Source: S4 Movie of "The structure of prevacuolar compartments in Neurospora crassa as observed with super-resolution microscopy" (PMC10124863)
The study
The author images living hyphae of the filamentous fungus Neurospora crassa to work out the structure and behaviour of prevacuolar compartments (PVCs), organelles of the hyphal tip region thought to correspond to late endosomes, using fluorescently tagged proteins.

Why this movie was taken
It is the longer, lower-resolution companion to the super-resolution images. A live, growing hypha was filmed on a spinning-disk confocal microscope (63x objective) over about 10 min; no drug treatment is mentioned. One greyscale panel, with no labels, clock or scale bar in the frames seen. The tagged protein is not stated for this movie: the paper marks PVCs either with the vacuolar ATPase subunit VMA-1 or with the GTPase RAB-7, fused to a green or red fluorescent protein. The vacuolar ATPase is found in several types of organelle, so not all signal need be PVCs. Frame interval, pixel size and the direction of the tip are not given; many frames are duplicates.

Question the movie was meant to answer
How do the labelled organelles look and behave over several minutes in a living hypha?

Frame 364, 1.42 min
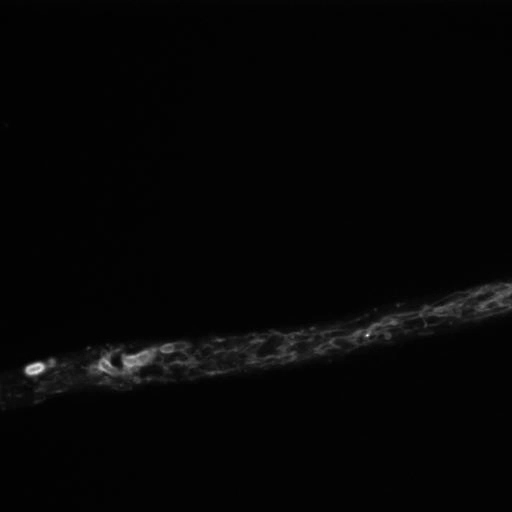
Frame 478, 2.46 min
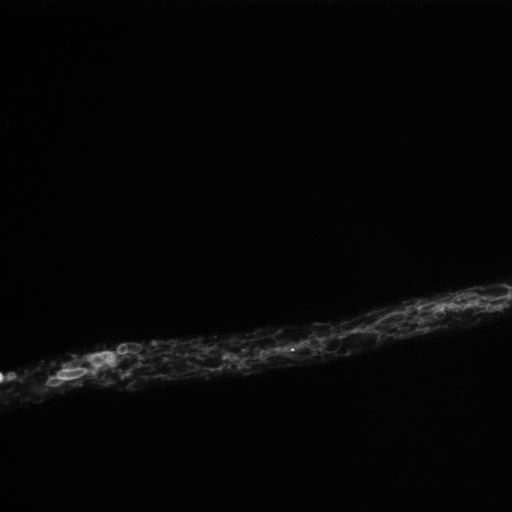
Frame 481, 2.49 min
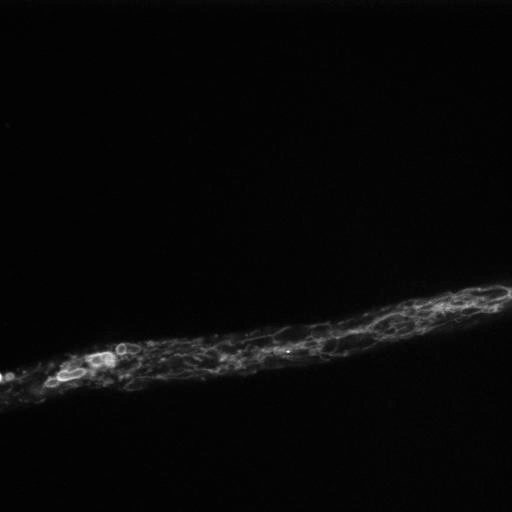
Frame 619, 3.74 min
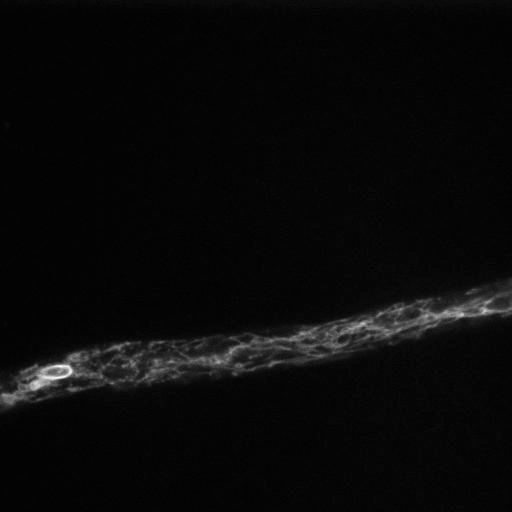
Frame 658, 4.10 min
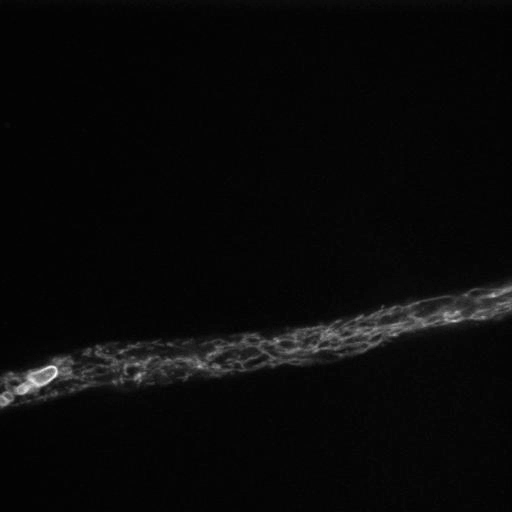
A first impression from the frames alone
A small satellite repeatedly sits at the trailing pole of a larger compartment. Seen: the leading capsule carries a small body on its rear side at 1.42-1.99 min. A rimmed body sits at the rear of the newly smooth capsule at about 2.73-3.5 min. The isolated oval has a faint body at its rear from 4.26 min. A ring sits at the main capsule's rear at about 4.9-6.0 min and again at 8.6-9.8 min. In the paired rings, the longer member leads and the rounder one follows. There are exceptions: a neighbour also abuts the capsule's front at 4.3-5.5 min, and a smaller body lies ahead of the long oval near 2.1-2.5 min. Inference: passive plug flow gives no reason for a preferred pole. A trailing bias would suggest that large bodies are pulled slightly through the cytosol with satellites on a leash, that the contact machinery is polarized, or that budding and retrieval happen at the rear. The notes describe these contacts one at a time and do not consider a shared polarity.

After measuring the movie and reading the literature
Small vacuole-like bodies flank larger ones, front and rear
In one growing fungal thread, small ring-shaped compartments do sit just behind larger ones for about a minute, but others sit in front, and too few were filmed to show that the rear is preferred.

What could not be tested comes first. Rear preference needs many independent compartments in 3D; this is one hypha in one plane. Tethers, motors and budding were not imaged. The tests that could be run gave mixed results.

The tip is taken to lie left, because the tubular network, which begins behind the prevacuolar compartments in Fig 1, fills the right and all bodies drift left. The tip is not in view.

Rear contacts are real: 4 clear episodes and 1 faint. A small body stays behind the leading capsule in 24 of 24 aligned frames, and a ring stays behind the main capsule late in the movie. The isolated oval has only a faint tail.

Front contacts are also real: 3 at the pole, 2 at the front flank, and 1 with a gap. One pair runs in the reverse order, round ring leading. Counting poles only, the tally is about 4 to 3. It was made by eye and unblinded.

The automated count leans the other way. Rear signal exceeds front in 107 of 130 scored frames: leading capsule 11/11, oval 64/64, main capsule 0/12, 12/23 and 20/20 in successive segments. This counts against my reading, but it is three bodies at most, half of it is the oval's tail, and label is denser behind the two most apical bodies even away from contact. The main capsule itself changes sign.

Pulling predicts that large bodies outrun the cytoplasm. The answer depends on the speed estimate. With end-point speeds the body leads in 14 of 17 comparisons with masked network, including 6 of 6 against the network behind. With fitted speeds it leads in 10 of 17, and in 3 of 6 against the network behind. A small forward slip is therefore unresolved, neither shown nor excluded.

Two other movies contain one touching pair each. In S5 the rear ring is equal or larger; in S3 the rings are nearly equal. So 0 of 2 repeat the pattern.

The paper, the nearest work opened, reports bulk-flow motion and shows a touching doublet, but says nothing of polarity. The 2009 and 2015 papers could not be opened, so absence from the literature is not established.

Conclusion: persistent contacts are seen in this hypha at both ends of large compartments. A shared trailing polarity is not established, and its proposed causes are untested. Axial rows carried mainly by the cytoplasm are the simplest explanation, by inference.

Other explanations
1. Rear-biased attachment with large bodies pulled ahead: about 10%. For: rear > front in every scored frame of the leading capsule, oval and main E; body faster than the network beside it in 5 of 6 segments, and 22% and 13% faster than the network behind it in C and E with fitted speeds. Against: main C 0/12 and main D 12/23; reversed pair and front contacts; slower than the network behind in 3 of 6 and ahead in 3 of 5 with fitted speeds; 0 of 2 other movies. No motor or tether was imaged here.
2. Density gradient: denser label towards the rear near the tip (Fig 1) makes rear signal likelier. Far-field rear vs front: oval 24 vs 18, leading capsule 30 vs 18. Contributes to those two. It cannot explain the discrete body behind the leading capsule, nor main E, where the far field is higher in front (70 vs 39).
3. Apparent contact by depth: not excluded in one plane. Co-motion for 0.6-1.2 min makes it unlikely for the leading capsule and late ring; possible for the oval's tail and flank contacts.
4. Budding/retrieval at the rear or polarized tethers: untested; no budding seen in sampled frames.
5. Compaction by slowing flow: speed falls from about 0.6-0.7 to 0.3 px/frame towards the tip in 364-655. Speculative: crude widths show no matching widening, and stage or hypha motion was not separated.

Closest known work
Nearest opened: PMC10124863 (source): same organelles, a touching PVC doublet in Fig 4/S5, bulk-flow motion. Left as new: only a front/rear tally of contacts, which shows no established bias.
PMC6702951 (opened at selected passages): PVC, tubular and spherical-vacuole zones along N. crassa hyphae; no satellite polarity in those passages.
PMC4664880 (Bowman 2015) and PMC2794220 (Bowman 2009): probably most relevant, could not be opened.
PMC9882315 and PMC5176036 (openings only): organelles hitchhiking on motile early endosomes, motor-driven, different organelles.
PMC11099166 (opening only): HOPS-dependent vacuole fusion in Candida.

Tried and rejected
Near-pole signal with far-field control: mixed by segment, partial segmentation, thresholds chosen by hand. First masked slip measurement gave too few values; ensemble version used after two scripts failed on 3-channel frames. Its result changes with how body speed is defined, so my earlier wording "no consistent slip" is replaced by "unresolved". Unmasked flow profiles include the bodies and were not used for slip, only the fitted body speeds were. Threshold widths too crude. Duplicate frames: successive kept frames differ almost throughout. Tracking left out most of the stage-move and blur frames near 349-364, 661-676 and 1270-1309.

